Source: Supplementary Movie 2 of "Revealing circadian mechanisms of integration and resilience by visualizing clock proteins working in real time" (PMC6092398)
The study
The authors use high-speed atomic force microscopy (HS-AFM) to film single molecules of purified cyanobacterial (Synechococcus elongatus) clock proteins in buffer, and study how KaiA and KaiC behave together. KaiC forms hexamers with two stacked rings, CI and CII; the CII ring carries C-terminal tentacles.

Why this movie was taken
It belongs to a set comparing wild-type and tentacle-deleted KaiC, fixed to a surface with either the CI or the CII side up, with KaiA in the solution. Here wild-type KaiC hexamers sit on amine-coated mica (AP-mica), CII side up. There are no fluorescent labels: the probe scans the surface and brightness shows height (brighter is taller), so colour does not tell the proteins apart. Single panel. It opens on a title card, which gives 1 frame per second; the printed clock is in seconds, from 0 s to 15 s. Scale bar 15 nm. The file holds many repeated frames.

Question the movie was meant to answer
Does KaiA interact with wild-type KaiC hexamers whose CII side is exposed, and if so, where and for how long?

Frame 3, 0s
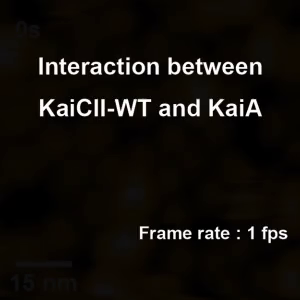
KaiC is the central enzyme of the cyanobacterial clock, a hexamer of two stacked ATPase rings. CI sets the slow ATPase pace and, late in the cycle, offers the KaiB binding site. CII adds and removes phosphates at Ser431 and Thr432. From each CII subunit a flexible C-terminal tentacle extends into solution. Structural and biochemical work shows that a KaiA dimer grips this tail, which pulls on the A-loop at its base and shifts CII toward autokinase activity; without KaiA, KaiC drifts toward dephosphorylation. Because one KaiA contact is brief compared with a roughly 24-hour cycle, KaiA probably works by repeated visits, so dwell time matters as much as affinity.

Here the wild-type hexamers are held on AP-mica with CII and its tentacles facing the KaiA-containing buffer. A visit should appear as extra height on or beside a ring, lasting as long as the complex survives; contacts much shorter than the one-second scan would be missed or smeared.

The title card covers this moment. Faint taller patches beneath it suggest that protein is already on the surface, but no ring can be resolved and KaiA cannot be told from KaiC, so the binding state at 0 s remains open.

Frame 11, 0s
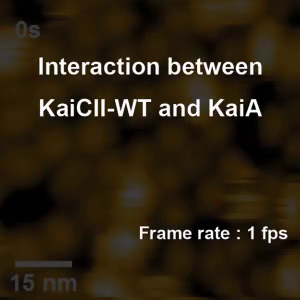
The proteins themselves have not changed: the clock still reads 0 s, and the brightening is the title fading off a single scan, so it reports no gain in height and no KaiA arrival.

That scan now shows KaiC as a crowded layer of rounded bodies, roughly 10 nm across, about the width expected for one hexamer, with low gaps of probably bare mica between them. The central pores are not resolved. Several taller, compact spots stand above the layer. They are good candidates for KaiA already held by CII tentacles, which would place it on the exposed face, but a tilted or stacked KaiC could look similar. Other tall signals, toward the right, are broken into streaks along the scan lines, as expected if a molecule moves or detaches while the probe crosses it, perhaps KaiA on a flexible tail. Only whether these spots vanish and return in later scans can separate visiting KaiA from fixed protein.

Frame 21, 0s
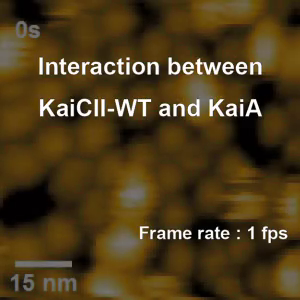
The proteins show no new event: this is still the single 0 s scan, and every body and tall spot keeps its place as the title overlay thins, so the extra brightness is not KaiA binding.

The clearer view does show how the tall material is distributed. Most KaiC hexamers stand at one common height with nothing resolved on top, while a minority of sites carry a taller spot. The spots lie on or against the KaiC layer, and the low gaps stay empty, which fits KaiA being held by KaiC rather than sticking to bare mica. If they are KaiA, only some hexamers are occupied at any instant, as expected for short visits.

The streaked patch toward the right is crossed in roughly a fifth of a one-second scan, so whatever breaks it up probably moves or unbinds within that time. Dwell times still need the next scans.

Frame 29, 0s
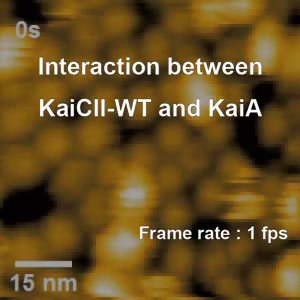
The KaiC layer and its tall spots are unchanged: this is still the one 0 s scan, with the title overlay thinning, so no KaiA has visibly arrived or left and the fraction of occupied hexamers cannot be updated.

The scan does set a small lower limit on residence. The compact spots near the centre are about 7–10 nm across, so at one scan per second the probe takes roughly a tenth of a second to build each one line by line. Whatever makes them, KaiA or raised KaiC, must have stayed largely in place for that long, whereas the streaked material toward the right did not. If both are KaiA, the difference may reflect a steadier grip versus a looser hold on a mobile tentacle, but that is a guess. Because neighbouring hexamers touch, a spot at their border also cannot yet be assigned to one KaiC.

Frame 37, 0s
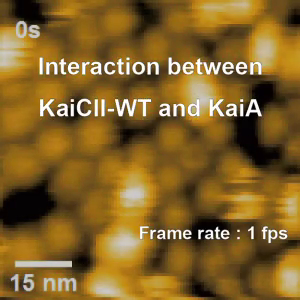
The KaiC layer and its taller spots have not changed. The clock still reads 0 s and this is the same scan, so the overall brightening is the title overlay fading and not KaiA landing on CII.

One earlier point needs tightening: I described occupancy "at any instant", but the probe takes about a second to cross the field, so hexamers near opposite edges were sampled at different moments and the count of tall spots is not a true snapshot.

The KaiC body bordering the curved gap, with open surface along one side, stands about as high as its packed neighbours. The common level is therefore probably a single layer of hexamers, which favours the taller spots being something added on top, KaiA or stacked KaiC. Hexamers that look bare may still have had KaiA visits too brief for the probe to catch.

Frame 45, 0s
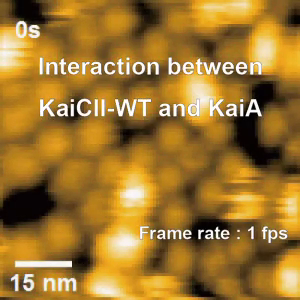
The KaiC layer and its tall spots are unchanged. The clock still reads 0 s and every body keeps its place while the overlay fades, so this interval shows no KaiA binding or release.

Three of the tall spots form a short chain below the centre, roughly 12–14 nm apart, slightly more than the approximately 11 nm between neighbouring KaiC bodies. That spacing would suit separate KaiA molecules on adjacent hexamers, since each hexamer carries its own six tentacles. Clustering could also arise if KaiA released from one hexamer is quickly recaptured by the next in such a crowded layer, but that is a guess, and a few stacked or raised KaiC could give the same pattern. Later scans could help: spots that come and go independently would favour separate KaiA visits, whereas a chain that persists unchanged would leave long-lived KaiA and fixed KaiC both possible.

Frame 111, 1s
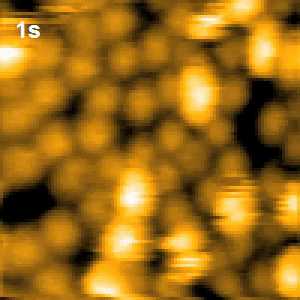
KaiA appears to be visiting the CII face. Between these two scans, new tall material appears below and right of centre, on or beside KaiC bodies that stood at the common height at 0 s. Its upper part is compact and its lower part is broken into streaks, so one KaiA may have shifted on its tentacle while the probe crossed it, though two molecules are possible. A fainter raised patch about 10 nm away has faded, so a short hop between hexamers is possible but unproven.

The streaked site to the right now shows a more compact spot, so its mobility is not fixed. The same KaiA may have settled, or another may have replaced it. The low gap beside it has largely filled, so some KaiC movement may contribute too.

The three-spot chain and the elongated tall spot above it persist. If they are KaiA, some complexes may last about a second or more, but unseen exchange or fixed KaiC remains possible.

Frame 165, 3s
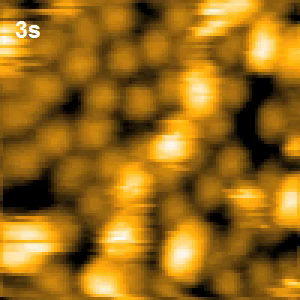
KaiA appears to be binding and leaving individual KaiC hexamers within seconds. Just right of the centre, between the elongated spot and the chain, a hexamer at the common height through 2 s carries a compact tall spot at 3 s, while its neighbours stay put. A broader, streaked mass also appears on KaiC at the lower left. It is too wide for one hexamer, so it may be two KaiA molecules or one moving during the scan.

To the right, the compact spot breaks into two smeared parts by 2 s and shrinks to a streak by 3 s, exposing a KaiC body at normal height and partly reopening the low gap. That favours KaiA moving on or off tentacles over KaiC shifting, as I suggested earlier. The tall spot at the lower right edge also largely disappears.

Residence varies: the broken material seen at 1 s becomes one compact spot by 2 s and remains at 3 s, probably a steadier KaiA complex lasting about a second or more, although exchange between scans would be invisible.

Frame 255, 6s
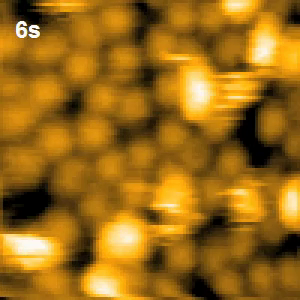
KaiA continues to turn over on the CII face, and several bound molecules have probably let go. Just right of the centre, the tall spot is lost by 4 s, and the next spot down its line follows by 5 s. Both leave KaiC bodies at the common height, while the two lower spots in that line remain through 6 s. Such separate departures favour individual KaiA dimers over raised KaiC.

Below and right of centre, the complex that was compact at 2–3 s becomes streaked at 4–5 s and is gone by 6 s. If one KaiA stayed throughout, it lasted about four seconds, probably loosening on its tentacle before release. Tall material appears on the adjacent hexamer at 5 s and persists at 6 s. Recapture is possible, but both sites were occupied at 5 s, so a second KaiA fits too.

Another visitor lands beside the long-lived elongated spot at 5 s and is only streaks at 6 s. The elongated spot itself persists, so stable KaiA, unseen exchange or fixed KaiC remains possible there.

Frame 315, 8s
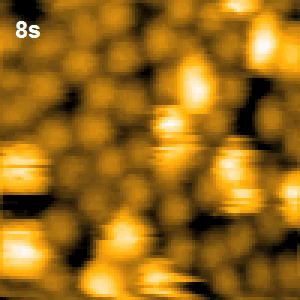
KaiA keeps sampling the exposed CII face, and over these two seconds landings outnumber departures: tall material covers about 10% of the field at 6 s and about 15% at 8 s. By 7 s the tall site below the centre and the streaks beside the elongated spot are gone, leaving KaiC at the common height, so the hexamers stay put after what is probably KaiA release. A visitor on KaiC above and left of centre appears only at 7 s, implying a residence under about two seconds. Another lands at 7 s beside the lowest spot of the chain, on a patch that was tall at 0 s, and stays through 8 s.

At 8 s, tall material lands at the left edge and on bare KaiC next to the elongated spot. The second includes the hexamer visited at 3 s, so a vacated CII face can probably be bound again. It spans about two hexamers and is compact above but streaked below, so one KaiA swinging on tentacles or two molecules would fit.

To the right, the site that has held tall material in every scan so far is compact at 7 s but cut short and streaked at 8 s, while a neighbour gained at 7 s persists. This suggests a loosening hold, possibly with transfer between hexamers. The elongated spot remains, consistent with stable KaiA, unseen exchange or fixed protein.

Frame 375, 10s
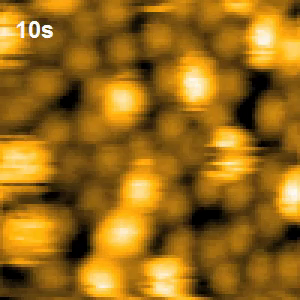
KaiA is re-sampling CII faces. The material that landed beside the elongated spot at 8 s is gone by 9 s, leaving KaiC at the common height, so that visit probably lasted under about two seconds. At 9 s a streaked visitor appears on another hexamer above and left of centre and is compact by 10 s. The hexamer at the top of the chain, bare from 5 s through 8 s, follows the same course. Both suggest KaiA that first moves on its tentacle and then settles, the reverse of loosening before release. One KaiA probably left the chain's top hexamer by 5 s, so this is a second case of a vacated CII face being bound again. A short hop or fresh KaiA from solution would both fit.

To the right, the streaked lower site is lost by 9 s, supporting loosening before release; its neighbour is compact at 9 s but broken at 10 s. The lower-left mass is also duller and more streaked, while the elongated spot and the newer arrivals at the left edge and beside the foot of the chain persist.

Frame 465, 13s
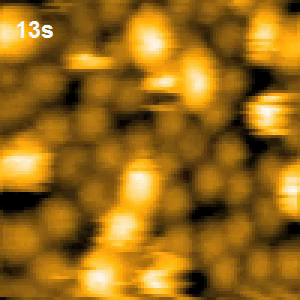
KaiA keeps redistributing over the CII faces, and its visits now span a wide range of durations. By 11 s the visitor above and left of centre and the broken site to the right are gone, leaving KaiC at the common height. In the same scan tall material appears on two hexamers bare at 10 s, one near the top and one across the low gap to the right. Both stay occupied through 13 s, so each complex may last about two seconds or more. Longer still are three sites whose occupation was seen to begin: beside the foot of the chain from 7 s, at the left edge from 8 s and at the chain's top from 9 s. All remain tall at 13 s, so KaiA may stay four to six seconds unless molecules exchange between scans.

The lower-left mass, present since 3 s, breaks up further at 11 s and is gone by 12 s, uncovering two ordinary KaiC bodies. That supports KaiA loosening before release, probably from both hexamers.

At 13 s, two sites near the top show tall material for only about a twentieth of the scan, suggesting contacts of tens of milliseconds or KaiA swinging on a tentacle. The elongated spot persists, so its identity stays open.

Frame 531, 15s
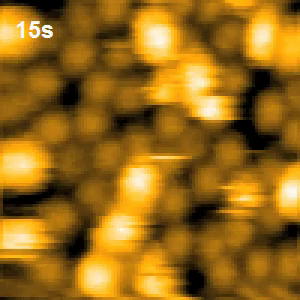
KaiA is still exchanging on the CII face, and one visit now has both ends. The complex across the low gap to the right, seen from 11 s through 13 s, is gone by 14 s, leaving its KaiC hexamer in place at normal height. If one KaiA stayed throughout, it lasted about two to four seconds.

At 14 s tall material appears on a hexamer near the centre, then stops abruptly at one scan line, so KaiA probably let go mid-scan, within roughly ten milliseconds, though the probe may have knocked it off. At 15 s only a single bright line crosses that spot, too brief to separate a recontact from a probe disturbance. One brief site near the top fills out at 14 s and fades at 15 s; the other is bare by 14 s. Of the visitors at 15 s, one is cut off beside the elongated spot, and two streaked ones reoccupy sites vacated earlier, to the right by 9 s and at the lower left by 12 s. All look loosely held.

Overall, KaiA probably does bind exposed CII, from under two seconds to several seconds. The sites filled at the left edge at 8 s and near the top at 11 s are still tall, so long residence is not confined to the spots present from the start, which remain unidentified.

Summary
KaiC hexamers run the cyanobacterial clock. In other work, a KaiA dimer grips a C-terminal tentacle on CII and promotes autophosphorylation. Here KaiC forms a crowded layer with CII facing the buffer, and taller material, probably KaiA, comes and goes on individual hexamers. At 0 s a minority are occupied. New visitors appear at 1 s and 3 s. Between 4 s and 6 s several sites empty, including one held from 1 s to 5 s. From 7 s landings outnumber departures: tall material covers about 10% of the field at 0–2 s and 15–18% from 8 s on, because several arrivals stay. Those at the lower edge (from 7 s), left edge (8 s), chain top (9 s) and near the top (11 s) are all still tall at 15 s. A broad lower-left mass, present from 3 s, is gone at 12 s and back at 15 s. Another site stays occupied from 11 s to 13 s and is bare at 14 s. The KaiC bodies beneath stay at their ordinary height, so the visitors turn over on a stable layer. Several tall spots last throughout and remain unidentified.

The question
Probably yes. Tall material lands on and leaves hexamers whose CII side is exposed, while the KaiC layer persists. Apparent visits range from less than two seconds (the 7 s visitor), through about two to four (11–13 s) and four (1–5 s), to perhaps seven or eight or more (left edge, lower edge, and the lower-left mass at 3–11 s). Unseen exchange between scans makes these estimates uncertain. The frames place binding on individual hexamers, not on tentacles. The companion movie of tentacle-deleted KaiC, CII up with KaiA, supplies that link: its layer is nearly bare, with tall material under 1% of the field, mostly thin streaks. That supports tentacle-dependent KaiA binding. It also means the single-line streak at 15 s cannot be counted as a KaiA visit. A KaiA-free movie of a similar wild-type layer would still be needed to identify the spots.

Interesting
1. Some hexamers are reoccupied while others stay bare. The top of the three-spot chain is tall at 0–4 s, bare at 5–8 s and tall again at 9–15 s, and a hexamer just right of the centre is visited at 3 s and 8 s, whereas several in the upper left stay bare in all 16 scans. KaiC phosphorylation, tentacle orientation or chance could explain this. So could nucleotide state, since ATP hydrolysis exposes the C-terminal KaiA-binding segments (PMC6549140). Moderate confidence in the pattern, low in the cause. Test: longer movies of phosphomimetic KaiC.

2. Occupied sites switch between streaked and compact, as at 9–10 s and before release at 4–5 s. KaiA may pass through a loosely tethered state before a firmer grip. Low to moderate confidence, since the probe can also drag molecules. Test: faster scans, lower force, shortened tentacles.

3. Visits seem to include brief and very long classes. Some spots, such as the elongated one, are present in every scan and could be fixed protein, but others arrive mid-movie and then stay four seconds or more, so long residence need not mean fixed protein. Two binding modes, or rapid recapture by six tentacles, could explain it. Low confidence. Test: wash out KaiA and see which spots remain.

